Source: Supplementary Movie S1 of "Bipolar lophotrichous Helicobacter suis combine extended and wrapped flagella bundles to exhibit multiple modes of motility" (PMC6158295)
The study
The authors film live, unlabelled Helicobacter suis, a stomach bacterium of pigs and humans with a tightly coiled body and a tuft of 4-10 sheathed flagella at each end. They use high-magnification phase-contrast video to ask how a bacterium with flagella at both poles swims, in culture broth and in purified porcine gastric mucin (PGM), and compare the observations with a numerical swimming model.

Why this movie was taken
It is a close view of a bacterium in PGM (15 mg/ml, pH 5), taken to look at a flagellar bundle and its position relative to the cell body. There is no fluorescent label: the image is grey-scale phase contrast, and the bundles of this species can be thick enough to be seen directly. Single panel, 100X oil lens, recorded at 100 frames per second (0.01 s per frame) and displayed at 30 fps, so slowed down. The printed clock runs from 0.00 to 0.87 s. Scale bar 5 µm. No arrows mark the structures.

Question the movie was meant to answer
Where does the flagellar bundle lie relative to the cell body while the bacterium swims?

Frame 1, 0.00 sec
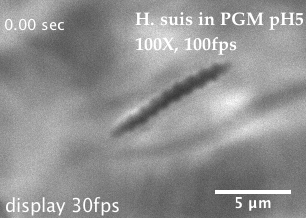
This is one live *Helicobacter suis*, a bacterium built to travel through stomach mucus. Its body is a tightly wound helix, seen here as a tapered rod about 9 µm long whose regularly notched edges are the coil's turns in side view, spaced about 0.9 µm apart. Each pole carries a tuft of sheathed flagella. In related bacteria, ion-driven rotary motors at the flagellar bases turn the filaments, which can gather into a bundle, while the body counter-rotates to balance the torque. A helical body may then add some corkscrew thrust of its own.

Two tufts raise a mechanical problem: if both pointed outward and pushed toward the cell's middle, they would oppose each other. One bundle could instead trail while the other pulls from the front or folds back around the body, and the movie tests where a bundle actually lies. Porcine gastric mucin gels below about pH 4, but at pH 5 it remains a viscous liquid that permits swimming (PMC10058440).

At time zero the cell is intact and very gently bowed, its upper half about 6° shallower than its lower half. No bundle can be identified with confidence: the bright streak flanking the lower pole could be a bundle held against the body or just a phase halo. One frame cannot show whether the cell is swimming, or which pole leads.

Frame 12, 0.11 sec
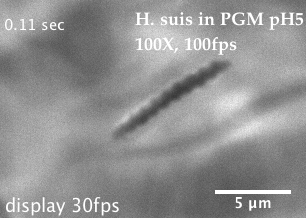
The bacterium is neither travelling nor visibly rolling: over 0.11 s its poles stay within a few tenths of a micrometre and the coil's notches keep their places along both edges to within about a tenth of a turn. A helix turning about its long axis would carry its notches one pitch along the body per turn, so the body is not counter-rotating, unless it made an almost exact whole number of turns between frames, which is unlikely. What changes is smaller: the long axis rocks by 1 to 2°, and the faint lower tip lengthens and shortens, as if the cell tips slightly in depth.

A body that does not turn could mean idle motors, or mucin or a nearby surface holding it. It could also mean that the two tufts balance. Bundles pushing outward from opposite poles would twist the body in opposite senses as well as push it in opposite directions, cancelling both roll and thrust. The movie does not yet distinguish these.

The bright streak stays on the same flank by the lower pole. Because the body is not rolling, that steadiness does not tell a halo from a bundle. Neither bundle can be located securely.

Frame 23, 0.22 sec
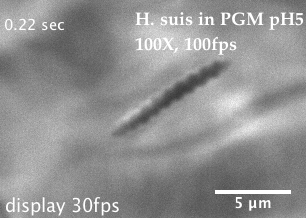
The cell keeps rocking in place without rolling: both poles end within about 0.1 to 0.2 µm of where they were at 0.11 s, the coil's notches stay fixed along the body to within about 0.15 of a turn, and the lower tip alternates between blunt and finely tapered. These shapes recur together with a 1 to 2° swing of the long axis, as expected if the whole cell tips slightly back and forth. Whatever torque the motors deliver becomes neither body rotation nor travel. Balanced tufts, tethering in the mucin, or motors that are largely idle would all explain this.

The bright streak along the lower half of the body fluctuates a little and stays on one flank. A bundle folded back from the lower pole remains possible, but so does a halo altered by slight tilt. No bundle is discernible extending beyond either pole.

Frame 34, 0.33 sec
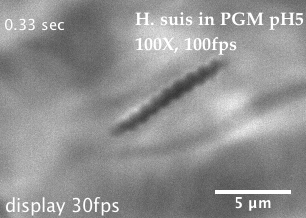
The bacterium is still held without rolling: the coil's notches stay in place along the body while the pole outlines sharpen and blunt, and neither pole moves more than about 0.2 to 0.4 µm. The related *H. pylori* averages about 17 µm/s in broth (PMC10058440), which would have carried it well over 1 µm in this interval, so this cell is effectively stalled. What motion remains is a rocking of 1 to 2° that has repeated roughly six times per second since the start. It could be driven weakly by the flagella or by movement of the surrounding mucin.

The long axis does not make the wide swing expected of a cell pivoting freely from one pole. Opposed tufts that cancel each other's thrust and torque, or mucin or a surface restraining the cell at more than one point, would fit, though neither is shown.

The bright streak stays on the same flank of the lower half and becomes slightly shorter and softer by 0.33 s, so its earlier fluctuation was not a bundle progressively folding back. A bundle lying along the body and a halo both remain possible.

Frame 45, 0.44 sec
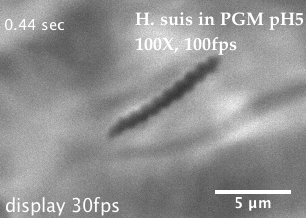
The bacterium bends without turning. Its upper half swings about 8° steeper while its lower half flattens by about 3°, so the shallow bow it had at the start straightens near 0.37 to 0.39 s and then reverses by 0.44 s. Through all of this the coil's notches hold their places along the body. A permanent curve rolling into view would have carried the notches along by about half a pitch, so the coil is more likely flexing, perhaps under flagellar torque or drag from the mucin. The body is therefore less rigid than its tight coil suggests.

The upper pole does not advance along the axis. The lower tip reaches about 0.5 µm further out, but part of that comes from a faint tip growing darker, as it would on tipping into focus. The stall has not ended.

The bright streak stays on the same flank of the lower half, now the concave side. This does not separate a bundle from a halo, and no bundle is evident beyond either pole.

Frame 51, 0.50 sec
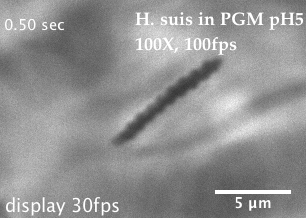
The bacterium now rolls for the first time. From about 0.45 to 0.48 s the coil's notches slide toward the upper pole by roughly 0.4 of their spacing while the poles make no matching advance, which is close to half a turn of a helix about its long axis. In the same moment the bow reverses: the body nearly straightens at 0.48 s and by 0.49 s curves the other way, with the upper half now the shallower one. Notches and bow changing together fit a curved coil turning over, unlike the bending up to 0.44 s. While it lasts the roll runs at roughly 10 to 12 turns per second, but it stops by 0.49 s.

The lower pole swings sideways by about 0.5 µm while mid-cell barely moves, and the cell makes almost no travel along its axis. Some torque therefore now reaches the body, but it does not yet become swimming. A brief imbalance between the tufts or a slip of the mucin's hold could each release such a half-turn.

The bright streak dims on its usual flank around 0.47 s, and brightness also appears on the opposite flank near the lower pole. A bundle circling the body or a halo changing with roll could each do this, so the bundle's position remains unresolved.

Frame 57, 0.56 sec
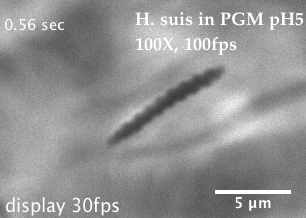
The bacterium now swings as a whole, and its roll has paused: its long axis tilts by about 5° in 0.06 s while the reversed bow stays almost unchanged. The coil's notches slip back by no more than about 0.15 of their spacing, far short of another half-turn. The earlier half-turn was therefore an isolated event, not one phase of a steady rotation.

The upper pole sweeps about 0.6 µm sideways while the lower pole barely shifts across the axis, so the cell pivots nearer its lower end. Uneven forces from the two tufts, or drag or holding by mucin near the lower pole, could cause this. Both poles also advance about 0.3 µm toward the lower-pole side, roughly 5 µm/s, a first hint of travel, though still brief.

The bright streak keeps its flank by the lower half although that side is now convex. It did not change sides when the body turned over, which leaves either a halo or a bundle moving independently of the body.

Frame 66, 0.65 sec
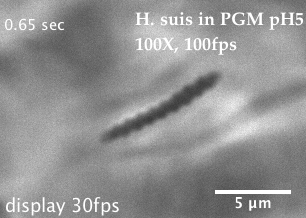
The bacterium makes a second half-turn, and this one carries it forward. Until about 0.61 s the body keeps its bow and hardly moves. Then between about 0.61 and 0.65 s the bow straightens and bends back to the sense seen at 0.44 s, with the upper half again steeper than the lower, while the whole body shifts about 0.4 to 0.5 µm toward the lower-pole side. That is roughly half the coil's pitch for half a turn. The notches therefore nearly hold their places in the mucin as the body screws through them, as a corkscrew would if it slipped little. One such step cannot show how much thrust comes from the coil and how much from the flagella.

The lower pole swings about 0.3 to 0.4 µm sideways and the upper pole somewhat less. Fixed anchoring near the lower pole, which the previous swing allowed, is less likely now that the lower pole moves freely, and net thrust may be growing.

The bright streak lengthens toward mid-cell, and a fainter patch appears on the opposite flank near the lower pole. A bundle wrapped around the lower half could show on both sides, but so could phase halos; no bundle is traceable from either pole.

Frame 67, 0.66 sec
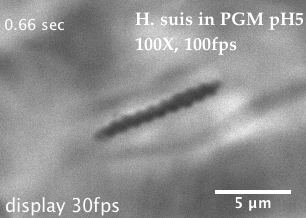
The bacterium abruptly reorients: its long axis tilts about 6 to 7° in 0.01 s, whereas the earlier 5° swing took 0.06 s. The upper pole sweeps roughly 0.6 µm sideways while the lower pole shifts part of that distance the opposite way, so the body turns about a point in its lower half. The cell also moves about 0.3 µm toward the lower-pole side, extending the advance that accompanied the last half-turn, although one frame step cannot establish a swimming speed.

The bow largely straightens in the same step, without the pause that followed the first half-turn, so the body may now be rolling faster and more continuously. A sudden change in flagellar thrust, perhaps from motor reversal or bundle rearrangement, or release from local mucin resistance could produce such a kick.

The bright streak tilts with the body on its usual flank, so it stays closely associated with the cell, as either a halo or a bundle pressed against it would. No bundle can be traced from either pole.

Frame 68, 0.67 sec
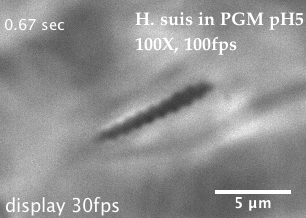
The bacterium's kick rebounds, and something now shows behind it. The long axis swings back by about 2 to 4°, and the upper pole draws in by roughly 0.5 µm while the lower pole stays within about 0.2 µm, so the cell looks shorter. A coiled body is unlikely to contract in 0.01 s. More probably it is wobbling in depth as well as sideways, since the upper half also becomes broader and blunter. With only one pole moving, this step alone is not clear travel.

A small dark spot appears about 1.2 µm behind the upper pole, separate from the body and absent there in the preceding frames. It could be a flagellar bundle extending from that pole, visible where one turn of it crosses the plane of focus. In a companion film of this species in broth, a bundle extended beyond the pole shows as a similar detached spot. Stirred debris remains possible from one frame.

The bright streak becomes sharper along its usual flank near the lower pole. A bundle folded back from that pole could lie there, but a halo changed by tilt and roll could look the same, and no attachment is visible.

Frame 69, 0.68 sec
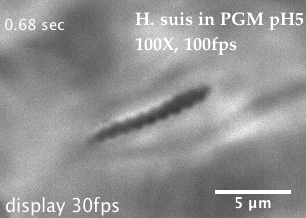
The bacterium now appears to be making headway, lower pole first. In this 0.01 s step the lower pole extends about 0.4 to 0.5 µm along the axis and the upper pole follows by roughly 0.2 µm. Across the last two steps both poles have shifted the same way, the upper one by more than 0.5 µm. A wobble in depth still adds uncertainty, and 0.02 s is too short to give a swimming speed.

The dark spot behind the upper pole persists, more diffuse and now about 1.7 µm from the body. A changed shape at a similar place is what an extended bundle rotating through the plane of focus would give. If so, the upper tuft trails and pushes, which agrees with the lower pole leading.

The body also bends again, its upper half steeper than its lower. A curved coil caught partway through a roll could look like this, as could flexing under uneven flagellar load.

The bright streak now extends past mid-cell along its usual flank. That allows for a second bundle folded back along the body from the leading pole, but a halo in the concave bend would look similar, and no attachment at the pole is visible.

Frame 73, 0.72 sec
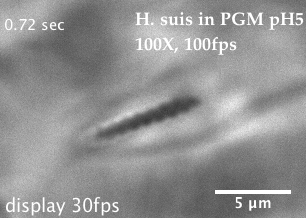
The bacterium is swimming, lower pole first, and wobbling strongly as it goes. From 0.68 to 0.72 s the upper pole advances along the axis by about 0.8 µm, close to 20 µm/s. The lower end does not show a matching advance because it dips out of view: visible length falls from about 8.5 to 7.5 µm by 0.70 s, recovers at 0.71 s, then drops to about 7 µm at 0.72 s. A coiled body cannot plausibly shorten and regrow that fast, so the leading end is probably tipping in depth and leaving focus. The bow also flips from frame to frame, so the half-turns of the earlier phase seem to have given way to continuous, much faster rolling.

Behind the upper pole the dark spot fans out at 0.69 s, appears compact again about 1.5 µm away at 0.70 s, and is fainter afterwards. It travels with the pole while its shape changes, which favours a rotating bundle trailing the cell over debris left behind.

The bright streak keeps its flank. Dark edging around the lower pole strengthens at 0.70 and 0.72 s. It could be a bundle folded back beside the body, but it darkens when the cell foreshortens, as a defocus fringe would, and no join to the pole is visible.

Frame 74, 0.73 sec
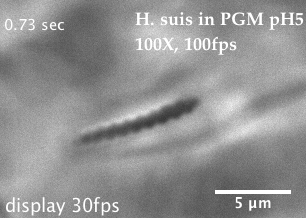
The bacterium tips back toward the focal plane: its lower end reappears about 1.2 µm further out, restoring the visible length from roughly 7 to over 8 µm, while the upper pole stays within about 0.1 µm. Within this single step the change is therefore mostly wobble in depth, but the recovered tip shows how far the leading pole has travelled: it lies about 0.8 µm beyond where it was at 0.68 s in a similarly long view. The coil's notches also sharpen along the lower half, as expected if that end has come back into focus. Short, long, short, long over 0.70 to 0.73 s hints at a wobble repeating about every 0.02 s, although so few samples cannot fix its rate. The body also bows slightly, its upper half steeper.

The dark edging around the lower pole fades and no longer clearly reaches past it. Its repeated strengthening when the cell foreshortens favours a defocus fringe, but a bundle swinging around the body in step with the wobble could do the same. The bright streak lengthens past mid-cell on its usual flank, again without a traceable join to the pole.

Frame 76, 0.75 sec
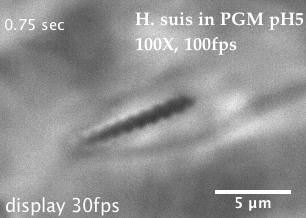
The bacterium keeps swimming through another wobble. The upper pole moves about 0.35 µm toward the leading lower pole in 0.02 s, in keeping with the pace since 0.68 s. The lower end meanwhile shortens back, so the visible length falls from just over 8 to about 7.5 µm, as expected if the leading end tips in depth again. It stays short at both 0.74 and 0.75 s, so the 0.02 s repeat I suggested does not hold.

The long axis dips about 2° and then steepens about 4 to 5°, while the bow straightens or slightly reverses at 0.74 s. If these swings mark half-turns, the body rolls at tens of turns per second, near this camera's limit; flexing could also contribute.

Faint dark smudges still follow about 1.2 to 1.4 µm behind the upper pole, as a trailing bundle seen partly out of focus would. Around the lower pole the dark edging strengthens again. It could be a defocus fringe of the tipping end, or the edge of the volume swept by a bundle folded back and rotating around the body. No attachment is visible.

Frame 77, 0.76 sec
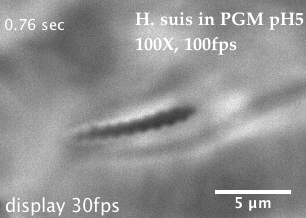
The bacterium makes another sharp wobble: its long axis becomes about 8° shallower in 0.01 s, slightly more than undoing the steepening at 0.75 s. The upper pole sweeps about 0.7 µm sideways while the lower pole extends by about half as much. The upper pole does not follow along the axis in this step, so it is mostly wobble laid over the swim. A bow returns, with the upper half steeper, as a rolling curved coil or a flexing one would show.

The bright streak moves with the body and lengthens well past mid-cell, toward the upper pole, on the concave flank. The broad dark bands farther from the body hold their places as the upper pole swings away from one and toward the other, and they already lay there while the cell was stalled. They are therefore background, probably mucin strands, and not a bundle. Only the finer dark edging close to the lower pole is new, and it still joins no pole visibly, so a folded-back bundle is not securely located.

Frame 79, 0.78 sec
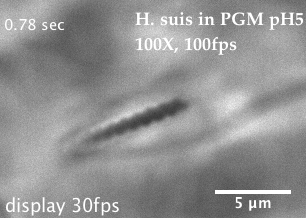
The bacterium swims on while it tips and swings: its long axis steepens by 7 to 8° over two steps, undoing the flattening at 0.76 s, and its upper pole advances about 0.45 µm along the axis in 0.02 s, again about 20 µm/s. The lower end draws in and fades, so the visible length falls to about 7 µm. That end is probably leaving focus while the cell as a whole moves toward it. The bow also straightens, as a rolling curved coil would.

Behind the upper pole a faint dark smudge, about 1 to 1.4 µm away, moves with the pole, in keeping with a trailing bundle.

By 0.78 s fine dark lines flank the body near the lower pole and extend about 1 µm past its visible tip, where they nearly meet. A bundle folded back from that pole and sweeping around the body could create such an envelope, so wrapping gains some weight. The lines strengthen with foreshortening, however, and the true tip probably lies inside them, out of focus. Defocus therefore remains a serious alternative, and no filament can be traced to its attachment.

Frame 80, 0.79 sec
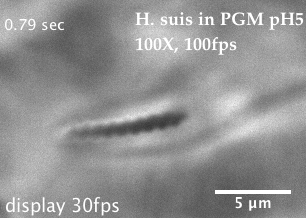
The bacterium makes its sharpest swing yet: its long axis flattens by about 11° in 0.01 s, more than undoing the two-step steepening up to 0.78 s. The upper pole sweeps about 0.8 µm sideways with only about 0.1 µm of advance along the axis, while the lower end reappears further out. This step again is mostly a body tipping back toward focus as it wobbles, laid over the swim. The bow also returns, with the upper half steeper. Bowed views like this came at 0.73 and 0.76 s too, three frames apart, which suggests a curved coil rolling roughly 30 times per second, unless the camera is undersampling a faster roll.

The lower tip now reaches close to where the fine dark lines converged. The projection past the tip that I weighed as evidence for wrapping may therefore have been the tip itself, out of focus. The lines fade near that pole, while the broad bands beside the rest of the body stay still as it swings between them, as fixed mucin would. The bright streak now runs nearly to the upper pole on the concave flank, but no attachment is visible.

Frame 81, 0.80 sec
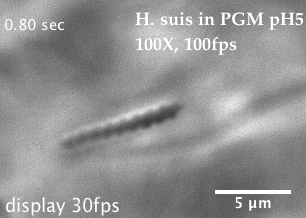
The bacterium rocks straight back. Its long axis steepens by about 8° in 0.01 s, undoing most of the previous flattening. The poles swing sideways in opposite directions by roughly 0.5 to 0.6 µm each, so the cell turns about a point near its middle instead of being held at one end. Large reversals on successive frames suggest a wobble near the camera's limit, probably a bent coil driven round by its flagellar motors.

Both poles also shift toward the lower-pole side, which continues the swim: the upper pole by 0.1 to 0.4 µm depending on how the swing is allowed for, and the lower tip by up to 0.9 µm as it comes into focus.

The bright streak turns with the body and narrows along its usual flank, as a halo or a closely pressed bundle would. The broad band on the other flank does not turn with the body, so most of it is mucin; a fuzzy patch beside the lower pole is new and could still be bundle or defocused tip. No attachment is visible.

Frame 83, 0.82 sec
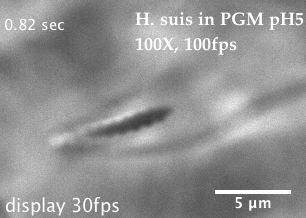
The bacterium tips in depth again while it keeps swimming. The upper pole advances about 0.65 µm toward the leading pole in 0.02 s, its fastest stretch so far. The dark part of the body shortens from about 8 to 5.5 µm, while a bright segment appears where the lower tip lay and extends beyond it. A defocused tip can reverse contrast like this, so the leading end is probably out of the focal plane and the cell itself need not have shortened.

Dark bands now flank the front half on both sides and run back from near the bright segment. The one outside the usual bright streak is new there since 0.80 s, and the fuzzy patch opposite has darkened, so neither is simply static mucin. A bundle folded back from the lower pole and rotating around the body would make such an envelope. So would the fringes of a defocused end: a companion film of this species in mucin shows a similar bright tip and dark flanking lines while one end is out of focus, although that cell is itself described as having both bundles wrapped. No attachment is visible.

A faint dark patch still follows the upper pole at about 1.2 to 1.5 µm, as a trailing bundle would.

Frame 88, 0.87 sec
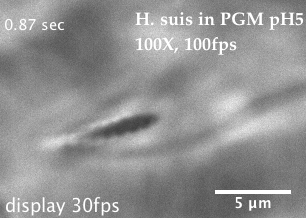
The bacterium swims on, lower pole first. The upper pole advances about 1 µm in 0.05 s, in uneven steps, and views of similar shape 0.03 s apart show the cell displaced by about 0.4 to 0.6 µm, roughly 15 to 20 µm/s, so wobble alone cannot explain the shift.

The long, slender view at 0.83 s returns at 0.86 s, and the stout one at 0.84 s returns at 0.87 s. This points to a roll or wobble near 33 per second, unless the camera is undersampling something faster. The cell then gains roughly 0.6 µm per turn, less than one coil pitch. Both speed and advance per turn match *H. suis* in broth when one bundle trails and the leading one is wrapped around the body (PMC10058440).

Dark bands persist beside the leading pole. At 0.83 and 0.86 s the notched coil can be followed forward to the bright segment, so that segment is most likely the defocused front of the body itself, and part of the banding must be its fringe. Only a faint darkening remains behind the upper pole. A leading bundle folded back around the body, as also known in *Campylobacter* (PMC7332011), fits how the cell moves. Without a visible attachment, wrapping remains probable, not proven.

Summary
*Helicobacter suis* moves when motors at its polar tufts turn flagella and its coiled body counter-rotates. This cell passes from a stall without rolling to fast, rolling swimming within 0.87 s. From 0.00 to about 0.45 s it neither travelled nor rolled: the coil's notches kept their places along the body, and the cell only rocked by 1 to 2°, about six times per second. Its shallow bow straightened and reversed between about 0.3 and 0.44 s with no movement of the notches, so the body flexed. At 0.45 to 0.49 s it made a half-turn in place, with notches and bow shifting together, then paused. At about 0.61 to 0.65 s a second half-turn carried it forward by about half a coil pitch.

A sharp kick at 0.66 s opened sustained swimming, lower pole first. The upper pole then moved at about 20 µm/s to the end while the body wobbled strongly in depth. Bow and tilt repeated about every three frames, so the body probably rolled near 33 turns per second and gained about 0.6 µm per turn. Between 0.50 and 0.87 s the upper pole moved 5 to 6 µm and the axis turned about 25°. What started the swim is not shown: a change in the flagella or release from mucin could have done so.

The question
The movie answers this partly. Behind the trailing (upper) pole a small dark spot appears at 0.67 s, is clearest to 0.70 s at about 1.2 to 1.7 µm from the body, and follows the pole more faintly to about 0.82 s, changing shape from frame to frame. It is most likely an extended, rotating bundle: a bundle extended beyond the pole looks similar in the companion broth film (Movie S2). No thread joins it to the pole.

At the leading (lower) pole a bundle folded back around the body is probable but not proven. Fine dark lines flank that end at 0.78 s and again at 0.82 to 0.87 s, and they are new where the pole has arrived. They strengthen when that end leaves focus, and a companion film (Movie S5) shows a similar bright tip and dark lines on an out-of-focus end, although that cell is also described as wrapped. The broader bands farther from the body were there from the start and stay still, so they are background, probably mucin. The motion supports wrapping indirectly: in earlier work *H. suis* swims mostly with the lagging bundle extended and the leading one wrapped, at about 23 µm/s and 0.6 µm per turn in broth, and is much slower when both are extended or both wrapped (PMC10058440).

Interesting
1. Rolling and travel are both absent at first and come on together. Two equal bundles acting outward from opposite poles would cancel thrust and body torque alike, so the onset could mark one bundle wrapping. Mucin or a surface letting go would look the same. I am confident of the change but not the cause. Fluorescently labelled flagellar sheaths, tracer beads in the mucin, and mutants with locked motor direction could separate these.

2. The wobble becomes much stronger once the cell travels. A curved body rolling fast, an asymmetric wrapped bundle, or freedom from restraint might each cause it. The increase is clear, but the rate near 33 per second could be an undersampled faster one at 100 frames per second. Filming at 500 to 1,000 frames per second in three dimensions, in broth and in mucin, would test it.

3. The body's bow reverses in two ways: once with the notches fixed, which means flexing, and then together with half-turns, which means a curved coil rolling over. The coil is therefore both curved and somewhat flexible, with moderate confidence. Imaging motor-paralysed cells, fast three-dimensional shape reconstruction of swimmers, and mechanical bending tests would show how much of the curve is fixed and how stiff the body is.

